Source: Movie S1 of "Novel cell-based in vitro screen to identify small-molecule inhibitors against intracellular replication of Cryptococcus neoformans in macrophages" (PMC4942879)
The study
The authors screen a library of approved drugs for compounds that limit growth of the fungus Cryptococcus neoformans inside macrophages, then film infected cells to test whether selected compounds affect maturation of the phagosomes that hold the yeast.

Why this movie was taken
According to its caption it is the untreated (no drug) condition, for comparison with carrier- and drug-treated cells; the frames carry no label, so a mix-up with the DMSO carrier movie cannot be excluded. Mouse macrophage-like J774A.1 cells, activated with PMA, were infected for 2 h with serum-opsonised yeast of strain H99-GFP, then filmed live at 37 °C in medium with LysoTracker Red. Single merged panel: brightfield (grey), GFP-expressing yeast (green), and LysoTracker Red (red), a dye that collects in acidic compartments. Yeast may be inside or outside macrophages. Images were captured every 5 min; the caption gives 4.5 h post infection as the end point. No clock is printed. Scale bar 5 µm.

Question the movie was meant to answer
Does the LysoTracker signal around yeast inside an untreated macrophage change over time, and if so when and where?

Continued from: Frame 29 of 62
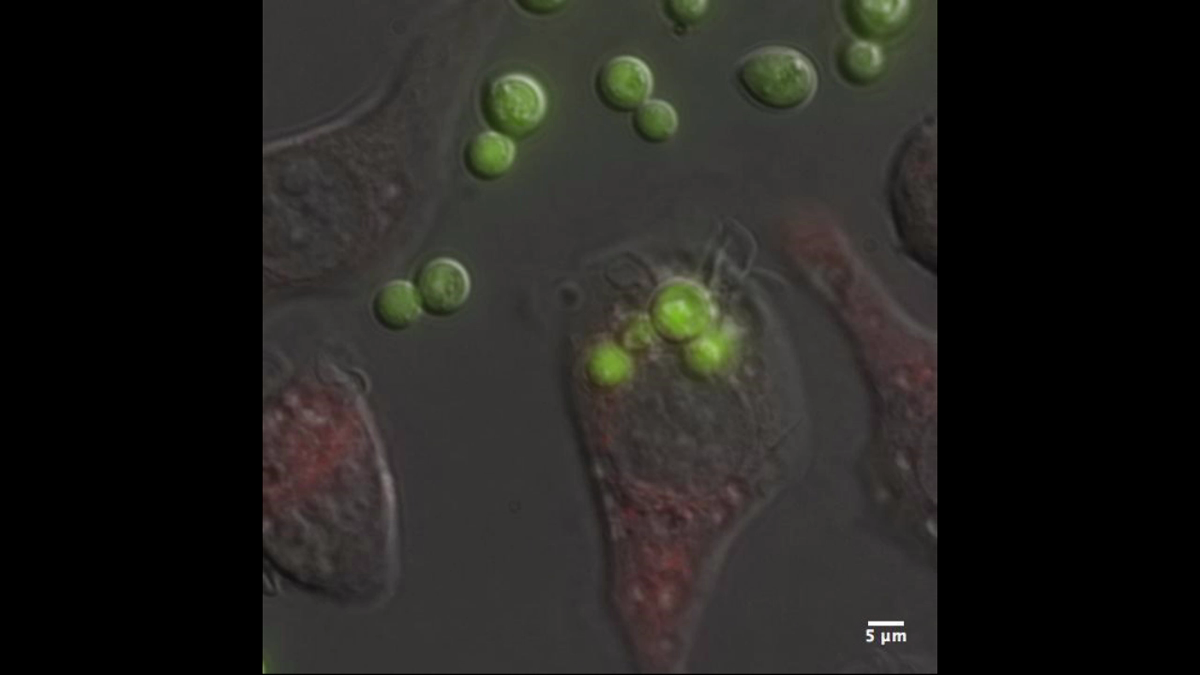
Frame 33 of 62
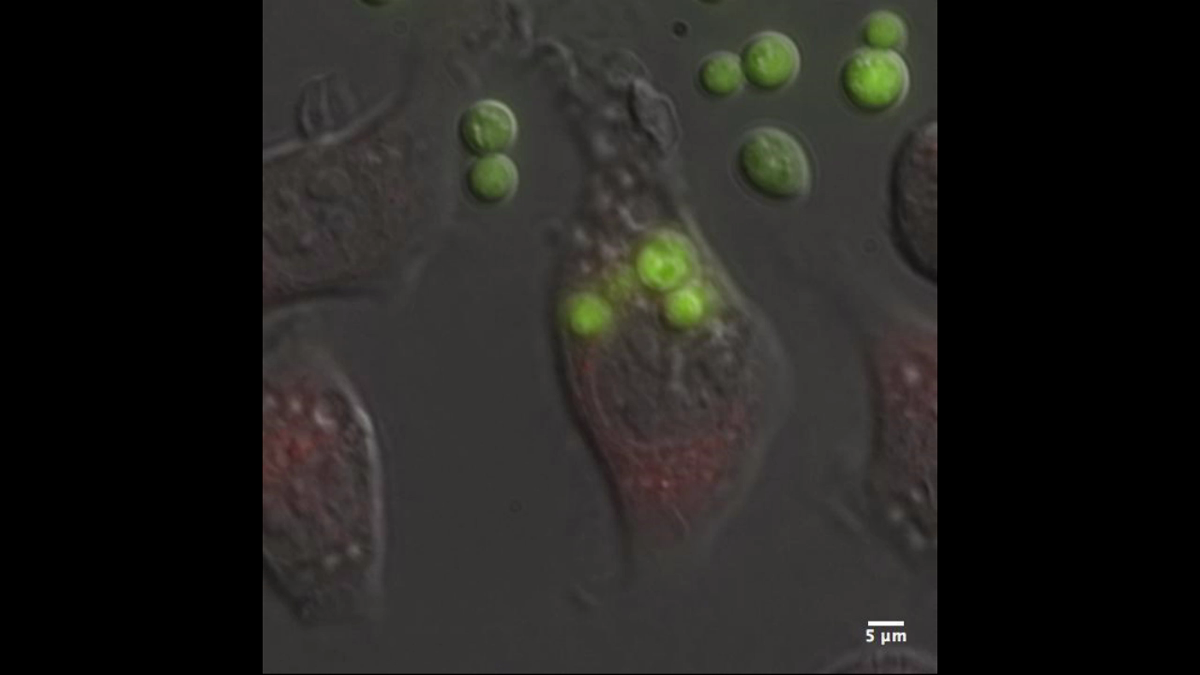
The macrophage commits to the reversal, sending a long ruffling process ahead of its yeast while the old front retracts as a tail. A tuft of ruffles appears first, then lengthens over about 15 min, probably by actin-driven protrusion. The nucleus and yeast follow steadily, the largest yeast by nearly its own diameter.

Small vacuoles fill the process behind the ruffles, consistent with renewed macropinocytosis. LysoTracker clears from the tail mostly in the first frame step, before the pale tip finishes retracting, and packs into a band behind the nucleus, still about 16 µm behind the yeast midway through. Only faint dye reaches the area ahead of the yeast, so most acidic vesicles still trail.

The yeast at the cell's edge and the small dim one briefly show thin dye-positive edges, lost as they blur. Focus or adjacent vesicles could explain this, so sustained phagosome acidification remains unshown. The dim yeast's weaker GFP also fits focus. No engulfed yeast visibly buds, and no free yeast is taken up.

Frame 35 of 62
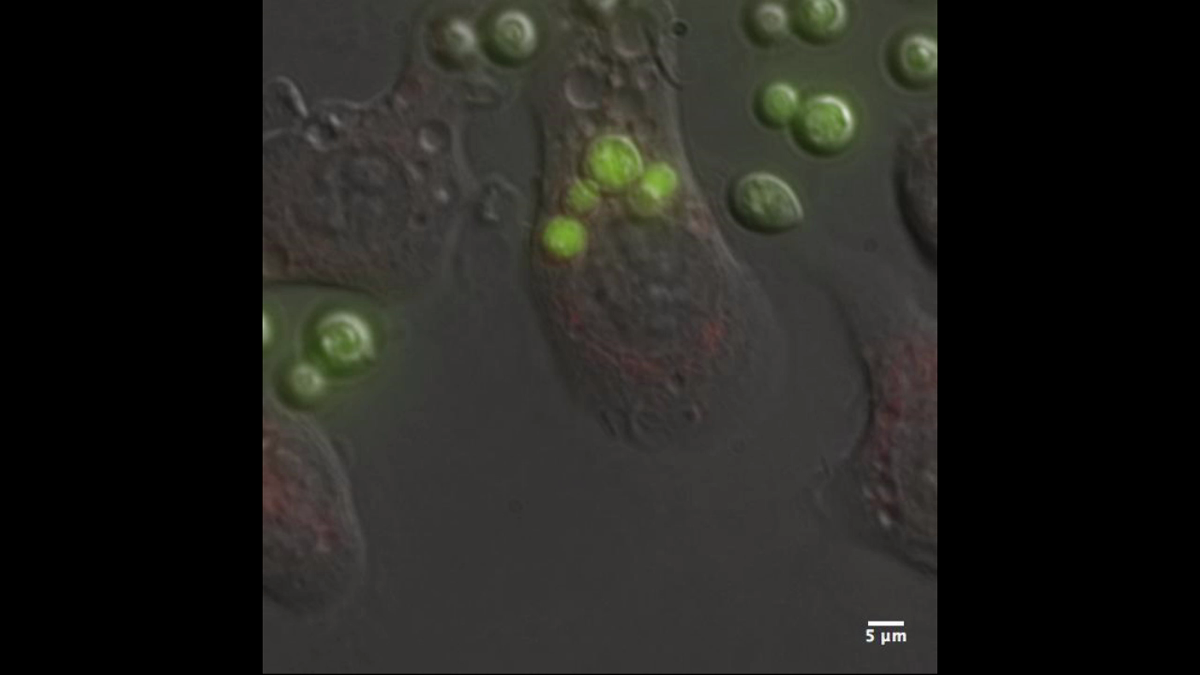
The macrophage accelerates behind its new front. It blunts its tail first, while the largest yeast advances about half its diameter. The body then surges, carrying that yeast roughly another diameter and a half in one frame step, nucleus following. Rear adhesions probably released, letting actomyosin contraction pull the body into the process already extended. Large clear vacuoles now sit in that process where small ones were, consistent with growing or fusing macropinosomes, though focus also shifts.

LysoTracker thins from a dense rear band into streaks and patches hugging the nucleus's rear, with faint dye along its flank and among the yeast. Some acidic vesicles may be moving forward. The yeast at the cell's edge has a partial dye-positive border, not a ring, so sustained phagosome acidification remains unshown.

The dim yeast sharpens into a clear round cell, again favouring focus. The small yeast beside the largest now appears as two overlapping bodies; earlier out-of-focus glow there suggests the count of four missed a fifth yeast, though a bud is possible.

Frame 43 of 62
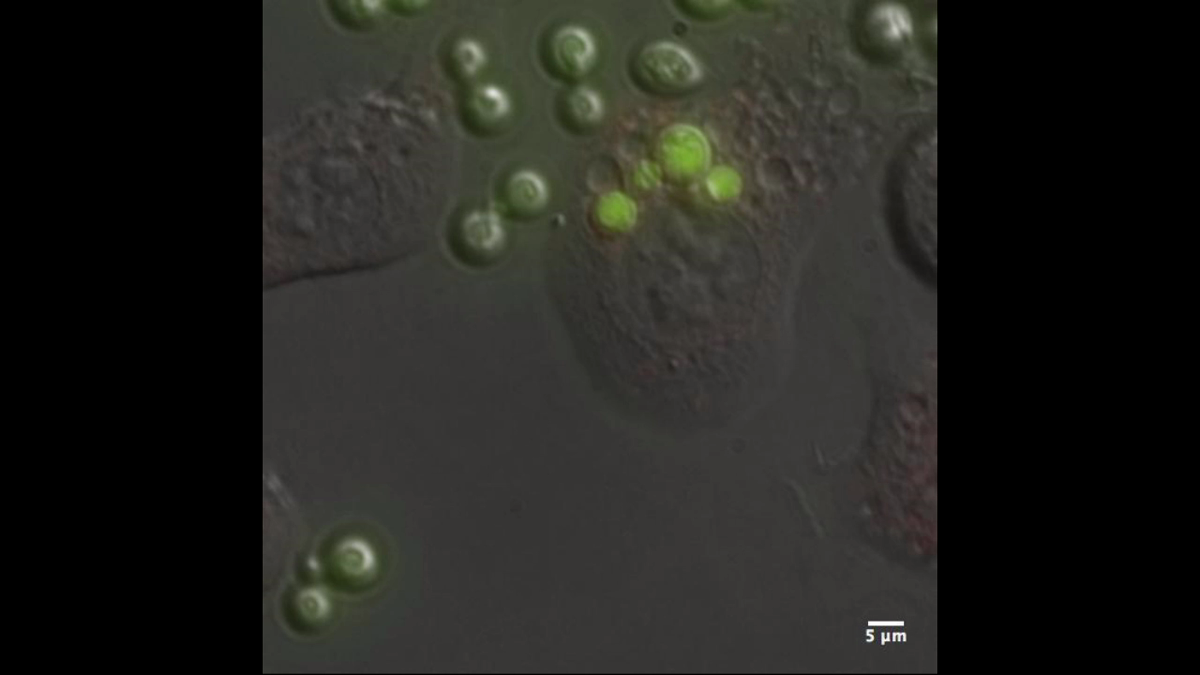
The macrophage turns sideways by growing a second front and abandoning the first. A small ruffle appears on the flank beside the yeast and spreads within about 15 min into a ruffling sheet packed with clear vacuoles, while the old process shortens into a blunt, LysoTracker-positive stub. The two protrusions probably compete for actin and membrane tension. The largest yeast first slips back slightly, then moves just over its own diameter toward the new front, with the nucleus and its companions.

The acidic band behind the nucleus fades to scattered puncta. Dye appears at the base of the new front and in the stub ahead of the yeast, so some acidic vesicles have probably moved forward, although bleaching or focus may explain the dimmer rear.

The yeast now stand out as dye-poor bodies within dye-bearing cytoplasm. Patchy dye borders the largest and the one at the cell's edge, but neither keeps a ring; sustained phagosome acidification remains unshown. The suspected fifth yeast stays attached to the largest one's companion, with a bright line where the two overlap, but it dims out of focus, so whether it is a separate cell or a bud is still open. A lemon-shaped free yeast passes the new ruffles without being engulfed.

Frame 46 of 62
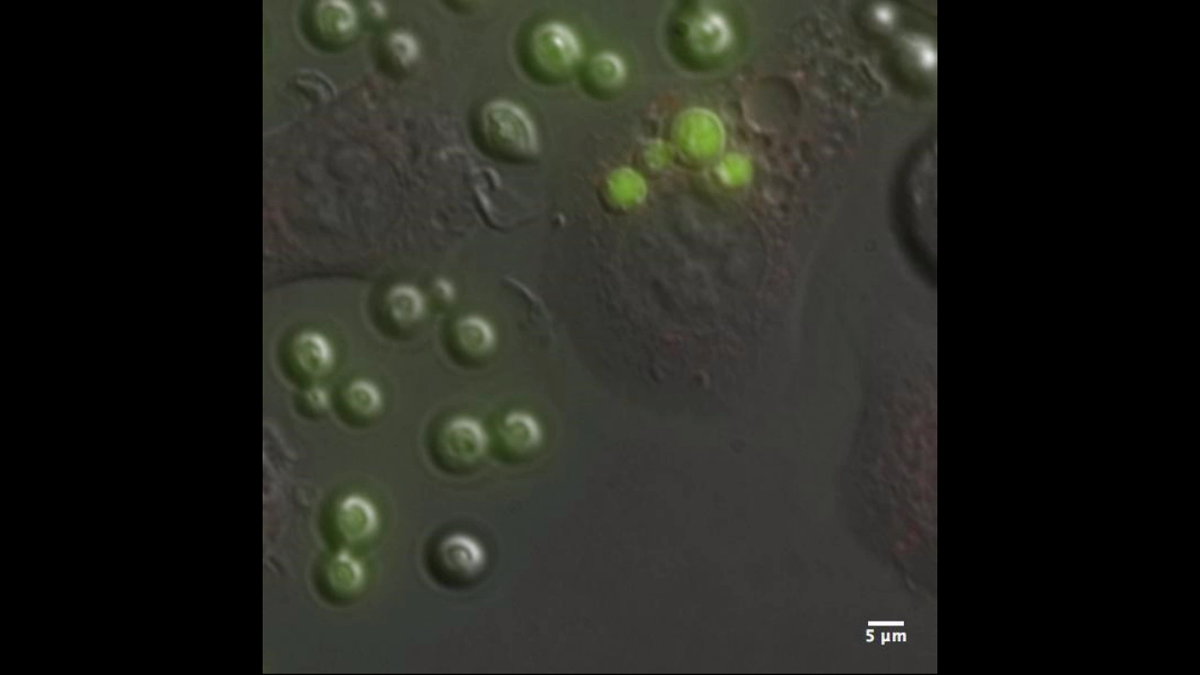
The macrophage keeps its new direction but slows, drifting its yeast and nucleus only about a third of the largest yeast's diameter over roughly 15 min. The broad front narrows into a process with ruffles at its tip, and one large clear vacuole now occupies its base where smaller ones had been. This vacuole may come from macropinosome fusion, but no fusion is seen.

LysoTracker grows richer around that vacuole and beside the yeast nearest the front, while the rear keeps only sparse puncta. Acidic vesicles have probably continued moving forward; fading at the rear with a gain at the front argues against bleaching alone. The yeast edges remain patchy, with no persistent ring, so sustained phagosome acidification is still unshown.

The left neighbour extends a curled, ruffling front toward this macrophage without visibly engulfing the lemon-shaped yeast passing beside it. One free yeast lacks visible GFP, so GFP may not reveal every yeast. No engulfed yeast clearly buds.

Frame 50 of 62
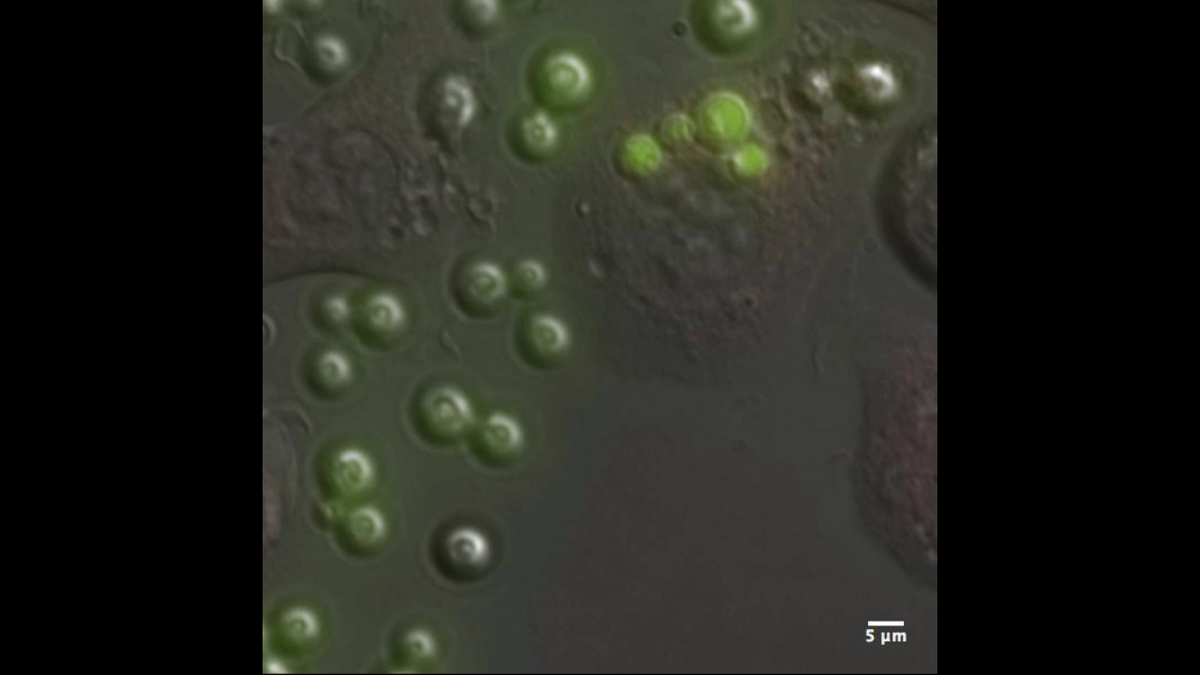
The macrophage keeps its polarity and creeps forward with its yeast, the largest advancing only about half its diameter in roughly 15 min. Its rear edge follows, so this is still whole-cell migration, probably slow actin protrusion balanced by rear contraction. The large vacuole at the base of the front shrinks and is replaced by a field of small ones, consistent with macropinosome shrinkage and renewed uptake.

A pair of yeast without visible GFP, probably mother and bud, meets the ruffles and remains over the process while turning. Contact or loose binding fits better than proven engulfment, since one plane cannot place the pair inside.

LysoTracker thins around the former vacuole but persists beside the yeast nearest the front and along the nucleus's flank. No yeast gains a ring, so sustained phagosome acidification remains unshown.

The left neighbour extends its ruffle, then pulls back to a blunt edge. One free yeast reveals a small bud, through growth or rotation; no engulfed yeast clearly buds.

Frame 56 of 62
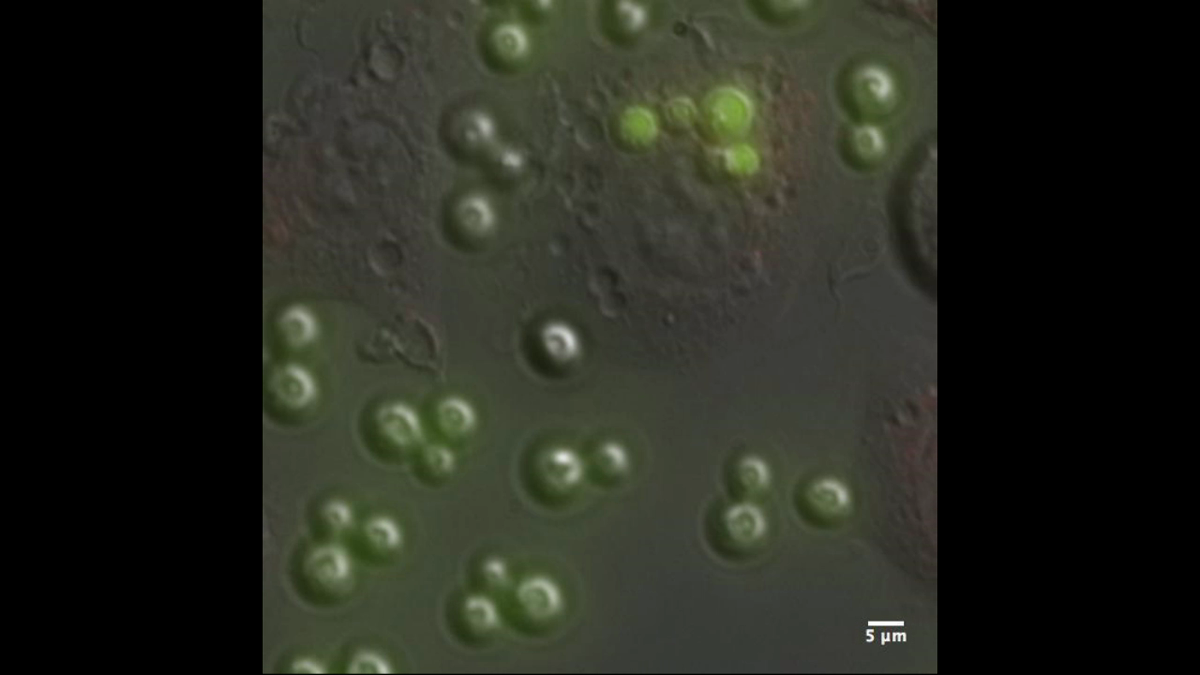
The macrophage stalls and spreads sideways instead of following its front. That process first widens around many small clear vacuoles, then shortens into a broad margin from about frame 54. Ruffles and larger vacuoles then appear on the opposite flank, beside the yeast at the cell's edge. Actin protrusion and macropinocytosis have probably shifted there, while nucleus and largest yeast hardly move and the edge yeast shifts about half its diameter.

LysoTracker follows the old process as it expands, then gathers in an arc between the largest yeast and the shortened margin, continuing along the nucleus's flank. Little reaches the new ruffles, and no yeast gains a ring, so sustained phagosome acidification remains unshown.

The yeast pair over the old process drifts off, supporting loose contact; its larger member then shows a faint GFP halo, so "without visible GFP" may have reflected focus. Among free yeast, one cluster turns as a unit while its small bud enlarges, probably through growth. No engulfed yeast clearly buds.

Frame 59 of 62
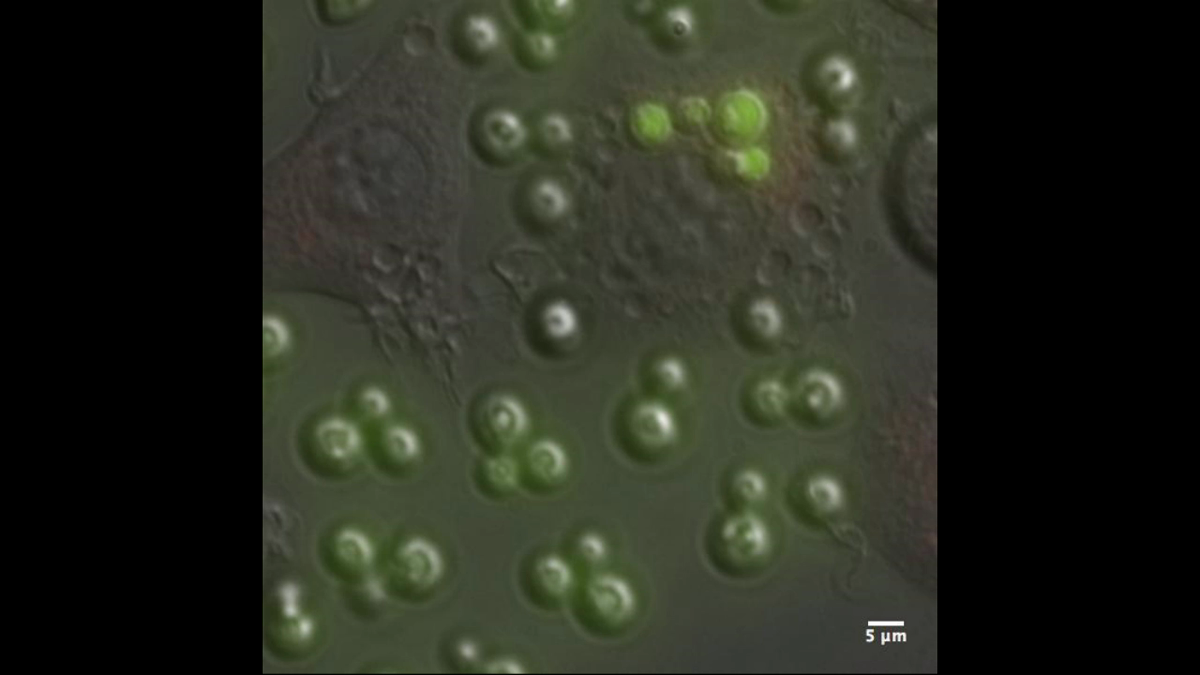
The macrophage abandons its sideways spread and repolarises again, opening a new front on the side where acidic vesicles had gathered. Ruffles first appear beyond that flank of the nucleus by frame 58, and a frame step later large clear vacuoles line it, as expected of renewed actin protrusion and macropinocytosis. The opposite flank draws in, packing its vacuoles near the nucleus, so the earlier shift of protrusion there was short-lived. The yeast drift together only about a quarter of the largest yeast's diameter toward the new side.

LysoTracker condenses from a long arc into a patch beside the largest yeast and its smaller companion, behind the new vacuoles, which show little dye inside. Faint dye also lies outside the edge yeast. This fits acidic vesicles clustering near phagosomes; no yeast gains a ring, so sustained phagosome acidification remains unshown.

The left neighbour pushes a vacuole-rich, ruffled process among free yeast without visible engulfment. Free clusters turn as units; no engulfed yeast clearly buds.

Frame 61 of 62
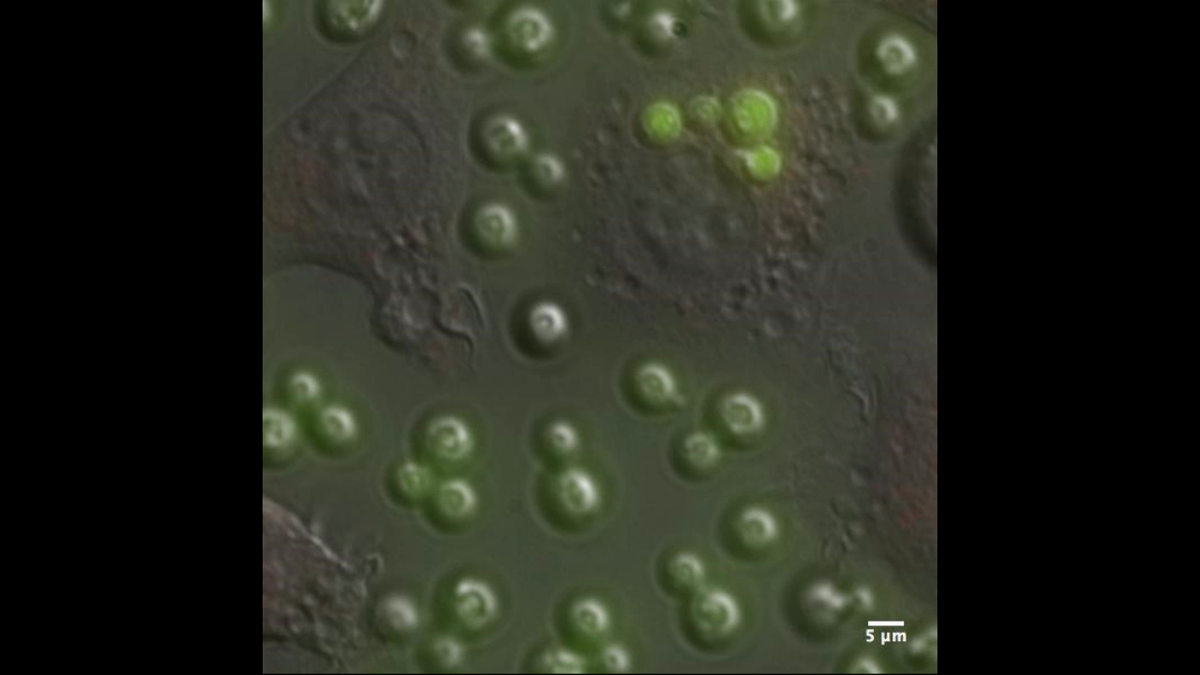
The macrophage keeps its newest polarity, but its front shifts along that flank toward the yeast. The ruffled tip farther from the yeast has withdrawn by the last frame, while the margin beside the largest yeast widens. All the yeast move together toward this side by about a quarter of the largest yeast's diameter, and the nucleus barely shifts.

The large clear vacuoles persist for one frame step, then give way to a band of many small ones, again consistent with macropinosome shrinkage and renewed uptake. LysoTracker loosens from its patch into streaks and puncta among these small vacuoles, reaching the outer margin. Acidic vesicles probably mix with, and may fuse with, macropinosomes there. A thin dye edge borders the largest yeast's smaller companion on that side only, so sustained phagosome acidification remains unshown this close to the end.

The left neighbour's process reshapes into curled, ruffled lobes. One free yeast shows a small nub, probably a bud; no engulfed yeast clearly buds.

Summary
An activated macrophage carries at least four engulfed yeast (possibly five) beside its nucleus while repeatedly changing direction. The file holds 49 different images, because every fifth step repeats one, so at 5 min per image it covers 4 h. On that clock the cell reverses by about 40 min and again by 60 min, holds that direction until about 100 min, reverses at 110 min, turns sideways by 165 min, then stalls and repolarises at about 220–230 min.

Ruffles form at each new front, probably by actin protrusion, and clear vacuoles, probably macropinosomes, appear behind them and later shrink. Acidic vesicles are rearranged along with polarity: around the yeast at first, in the tail at 60 min, behind the nucleus at 110 min, and near the new front at 180 and 240 min. The yeast stay clustered, keep GFP and do not clearly bud or enlarge, while budded yeast accumulate outside.

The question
The LysoTracker signal near the yeast changes mainly at the start: over and around the two smaller yeast it falls to about a third within 20 min, together with the cytoplasm beside them. Later it lies mainly in the tail beside the largest yeast (frame 16), mostly away from the yeast (frame 29), and beside them in patches (frames 46 and 61). These moves follow cell polarity, so they probably show acidic vesicles relocating rather than phagosome pH changing. The brightest dye in the field also falls about fourfold by the end, including in neighbours, so bleaching or dye loss and focus add to the decline.

No yeast gains a lasting ring or clearly holds more dye than its surroundings, and late in the film the yeast look like dark bodies in dye-bearing cytoplasm. In the D9-treated cell, by contrast, dye fills the yeast itself within the first quarter of the film to at least three times its surroundings, and its GFP drops about tenfold. The carrier-treated cell, like this one, shows no lasting filling, although early dye over its yeast is brief and shows how a passing signal can mislead. The movie therefore argues against D9-like dye accumulation, but a merged single plane cannot exclude mild acidification, or acidification lost before filming. In other work some *Cryptococcus* phagosomes acidify and then lose acidity, and others never acidify (PMC9538179).

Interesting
Acidic vesicles lag behind a reversal. After the turn at 110 min the dye still sits about 16 µm behind the yeast at 120 min, centres on them by about 150 min and lies ahead by 180 min. Lysosomes may follow a slowly reorienting microtubule array. The lag is fairly clear, although focus shifts at 135 min; its cause is a guess, so image microtubules and the centrosome, with and without nocodazole or dynein inhibition.

Ruffling macrophages touch free yeast without visible uptake (frames 11–16, 46–50). Yeast born after opsonisation may lack opsonins, capsule may block uptake, or the yeast may lie in another plane. Confidence is moderate for the absence of uptake and low for its cause; add fresh opsonised yeast late, stain for surface opsonins and capsule, and record z-stacks.

Engulfed yeast show no clear budding, whereas some free yeast's buds enlarge. The exception may be the largest yeast's companion, which from about frame 35 overlaps a second, dimmer body that could be a bud or a hidden fifth yeast. Phagosomes may restrain or delay growth, but one macrophage is a small sample and drift brings in many free yeast. Confidence is low to moderate; track budding in many cells with z-stacks and a wall label that marks mothers, alongside a ratiometric pH probe.

